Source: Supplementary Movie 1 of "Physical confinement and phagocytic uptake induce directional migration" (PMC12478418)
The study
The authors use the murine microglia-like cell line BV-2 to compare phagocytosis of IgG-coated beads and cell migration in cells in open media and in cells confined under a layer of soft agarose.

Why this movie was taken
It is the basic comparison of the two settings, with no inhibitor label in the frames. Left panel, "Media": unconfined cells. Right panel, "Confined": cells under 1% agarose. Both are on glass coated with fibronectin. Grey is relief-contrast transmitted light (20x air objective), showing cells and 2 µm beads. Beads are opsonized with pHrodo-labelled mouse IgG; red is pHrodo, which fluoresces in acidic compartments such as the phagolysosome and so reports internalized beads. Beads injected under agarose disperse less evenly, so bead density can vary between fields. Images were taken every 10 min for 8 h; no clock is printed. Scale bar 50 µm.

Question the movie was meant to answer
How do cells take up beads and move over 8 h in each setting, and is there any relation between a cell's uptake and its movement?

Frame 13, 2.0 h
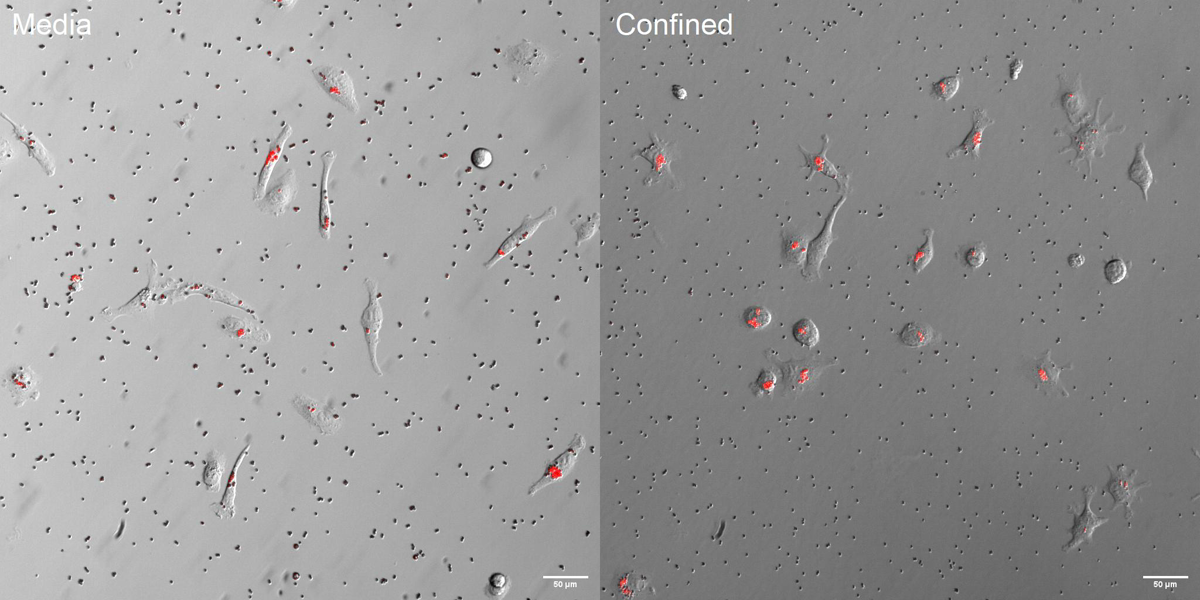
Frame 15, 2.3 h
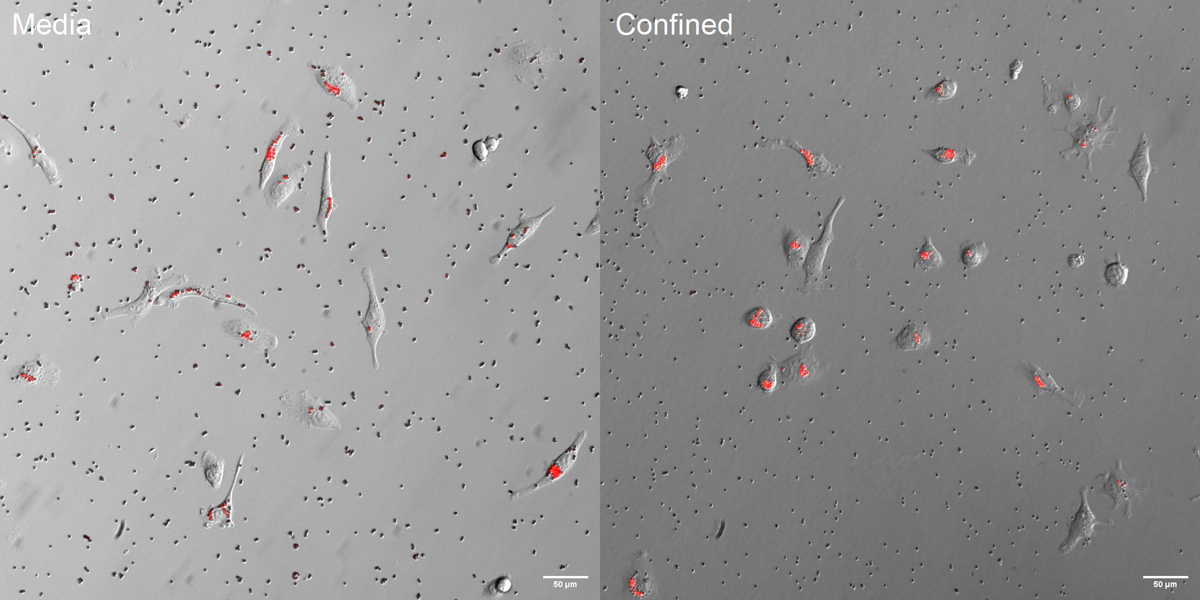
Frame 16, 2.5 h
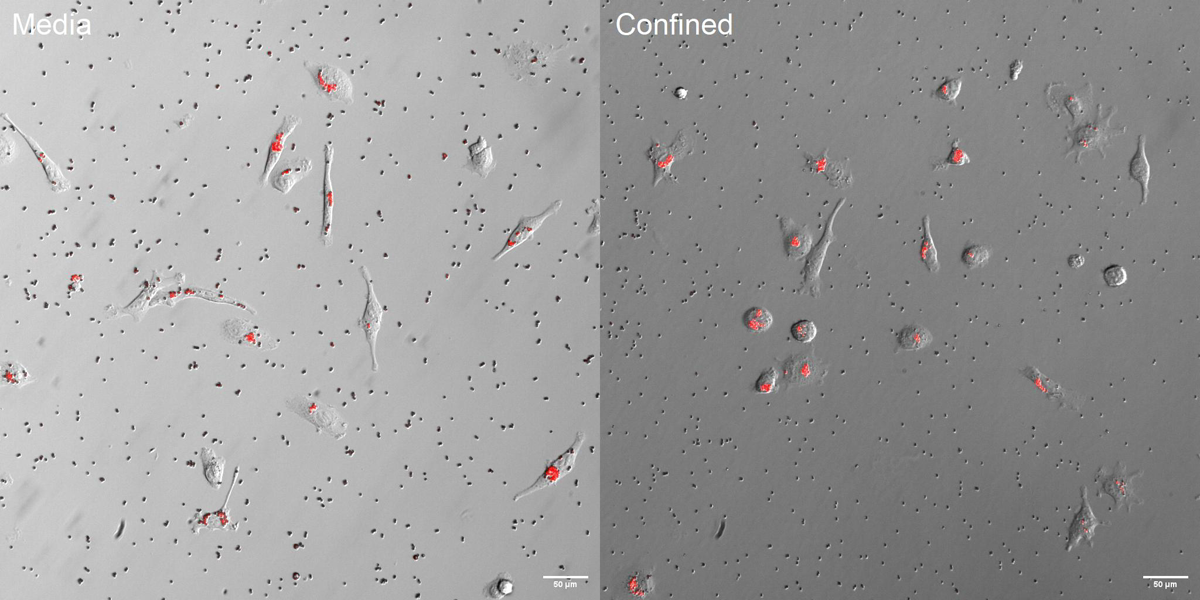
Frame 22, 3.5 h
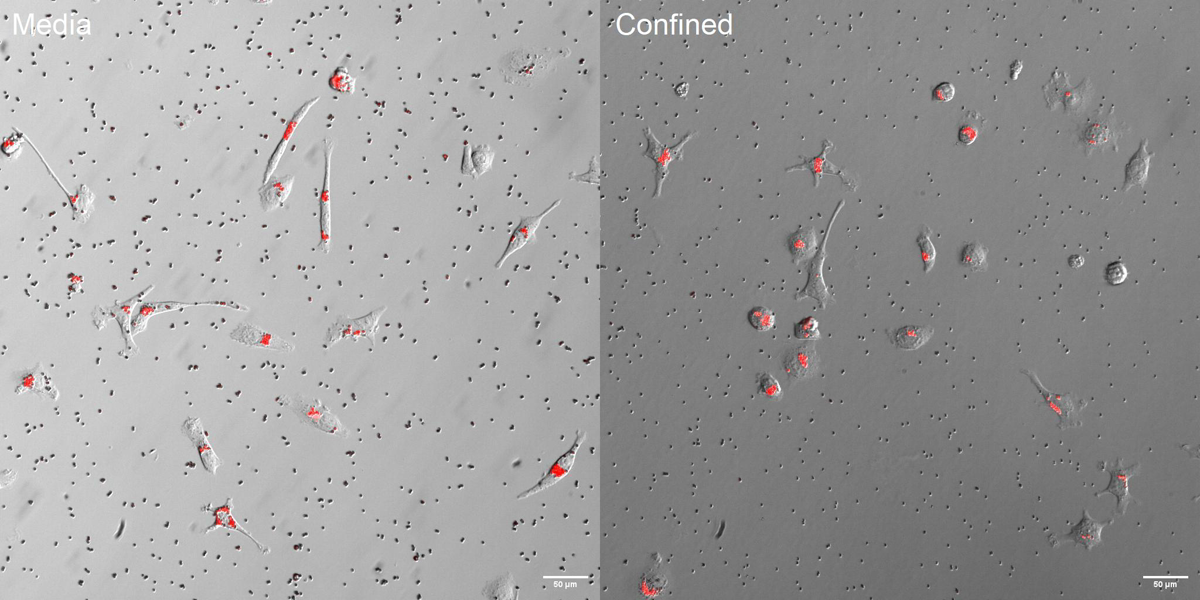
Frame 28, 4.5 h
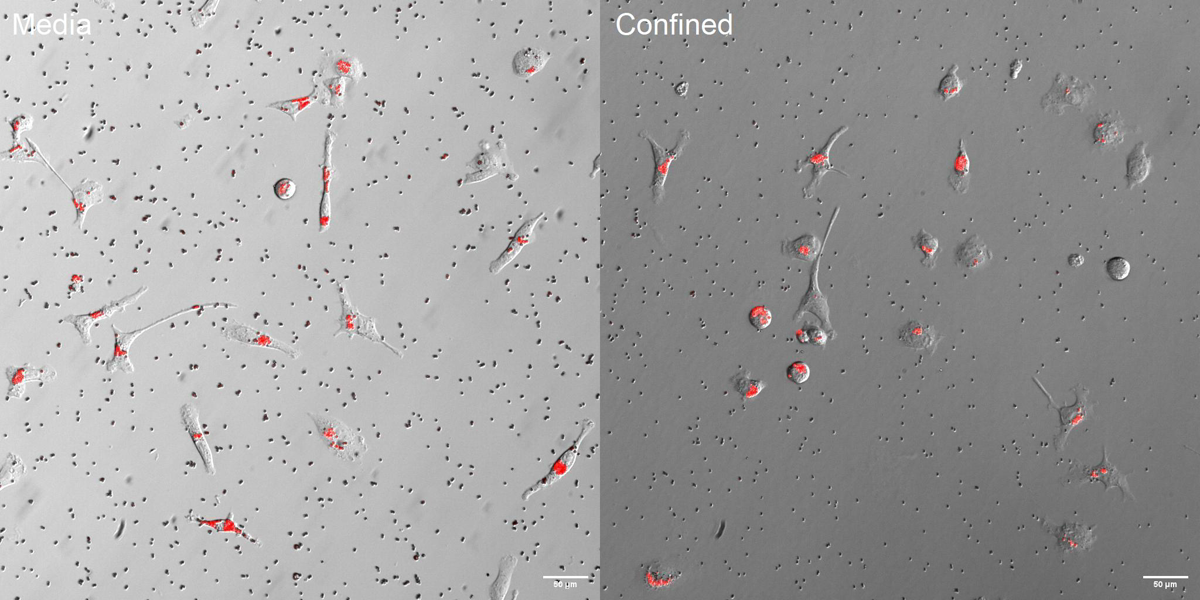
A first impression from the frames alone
Clustered phagosomes appear to disperse in the rounded mitotic cell before both daughters inherit them. The cell holds a compact pHrodo cluster at 2.8 h. At 3.2 h, as a sphere, it shows several separate spots spread across its interior. By 3.3–3.5 h the spots are more clumped, and by 3.8 h two lobes carry signal. Loss of a single perinuclear collecting point at mitotic entry, with altered microtubule transport, could scatter phagosomes and so help both daughters receive cargo. Microtubules are not visible, and a flat cell turning into a sphere also changes the projection.

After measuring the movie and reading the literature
Swallowed beads loosen before some microglia-like cells divide
In a few bead-loaded microglia-like cells (3 of 9 measured) the lump of swallowed beads spread out after the cell rounded up to divide, and in 21 of 22 divisions both daughters received some, much as is already known for lysosomes.

The tests that would settle the mechanism, 3D imaging with tubulin and chromatin, cannot be run on these movies, and several measurements go against the broad claim.

In the cell named by the first reader, phagosomes form an arc beside the nucleus while the cell is flat, a compact cap when it first becomes a sphere, and separate spots ten minutes later; both lobes carry signal at furrowing. Between cap and spots the cell radius is constant (12.7 to 12.9 px), Rg rises from 5.0 to 7.0 px and pieces from one to five, at every threshold tried. So the observation is real for that cell, and flattening cannot explain that step. The final spread is no larger than the arc in the flat cell. The second named cell keeps a single mass.

Loaded cells also divide in Supplementary Movies 3, 4 and 5. Over 17 hand-picked dividing cells absolute spread did not change (p=0.61). Spread relative to cell size rose in 15 of 17, largely because the outline shrinks. Within the rounded stage cargo became more central in 15 of 17 (0.35 to 0.23 radii, p=0.006), but rolling could do this, no matched control was run, and one rounded non-dividing cell also centred. Jumps of at least 1.33x in one step occurred in 3 of 15 mitotic steps (3 of 9 cells) and 0 of 28 non-dividing steps; without the two cells picked for visible scatter it is 1 of 11. The control steps are from confined cells, most mitotic steps from Media.

Two rounded non-dividing cells kept compact lumps for about 1.5 h, both under other treatments; small rounded non-dividing cells reached relative spreads of 0.63-0.70 like mitotic ones.

Both daughters received at least 10% of the signal in 21 of 22 divisions, median larger share 0.63, near chance. Position before division did not predict shares. One cell kept a polar lump and gave all of it to one daughter. Scatter as a device for sharing is therefore not shown. Loss of the interphase microtubule arrangement is the likeliest cause, but it is inferred.

In the parts read (text by keyword, Figure 2, legends) the paper does not report this; Figures 1 and 3-6 and supplementary figure pages were not opened. Dispersal at rounding, reclustering and near-random partition are known for lysosomes, and chance inheritance of beads for J774 cells. This is a new case of a known kind, of modest interest.

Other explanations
1) Geometry only: rounding shrinks the outline and changes projection. It explains most of the rise in relative spread (absolute Rg p=0.61), but not the 3 jumps at near-constant radius. About 25% as the whole story.
2) Rolling of a cap in a loose sphere (side view then face-on): can raise projected Rg and lower off-centre distance without dispersal. Against: pieces 1 to 5 and 1 to 4 in two cells. Not excluded, above all for the centring result and for main (284,188), where pieces were not counted. About 10%.
3) Blur, focus, saturation: red area grows on rounding in many cells. The named cell and the Movie 3 cell keep their pattern at thresholds 30-100; at 150 few pixels remain. Under 5% for the named cell.
4) Specific active scattering that secures equal sharing: against it, near-chance sharing and one cell (Movie 5, (711,411), f33-41) that keeps a polar lump and gives it all to one daughter (86:0). Under 5%.

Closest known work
Nearest: PMC8414588 (passages opened), review: when cells round in early mitosis lysosomes disperse through the cytoplasm, then recluster at MTOCs in telophase (citing Matteoni and Kreis 1987); partition is near-stochastic (citing Bergeland 2001). Same sequence; here the cargo is 2 µm beads in BV-2 cells.
PMC2535564 (opened in part): dividing J774 cells with polystyrene beads; shares as by chance (all to one daughter 10%, expected 6%). Same inheritance result; passages read do not describe bead scatter before division.
PMC6957743 (passages opened): leaky chromatin-proximal lysosomes peak in prometaphase, later move outward and go to daughters. Related.
PMC6163544 (abstract only): RAB5 vesicles at spindle poles. Different compartment.
Left as new: only the time course of acidified bead phagosomes between rounding and furrowing, in few cells. Literature search was limited to 10 queries, the last one unrun for lack of calls.

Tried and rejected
- General increase in absolute cargo spread: not found (17 cells, p=0.61).
- Eccentric cluster predicts unequal inheritance: not supported (Spearman -0.01, n=22; signed projection 0.33, p=0.13, a check, that run including two bad daughter splits).
- Exact chance sharing: median larger share 0.63 lies just above the 95% chance range if a phagosome is 6 px (0.55-0.62), inside it for 9 or 12 px; true phagosome number unknown.
- First segmentation included beads; replaced in a check. Bad outlines (J pre, K f23, X pre, others) left out of the paired test.
- Automatic daughter split failed for D (0:68) and G (7:44); a first hand placement was also wrong; corrected to 26:42 and 12:39.
- Detection script lost its output and was rerun.

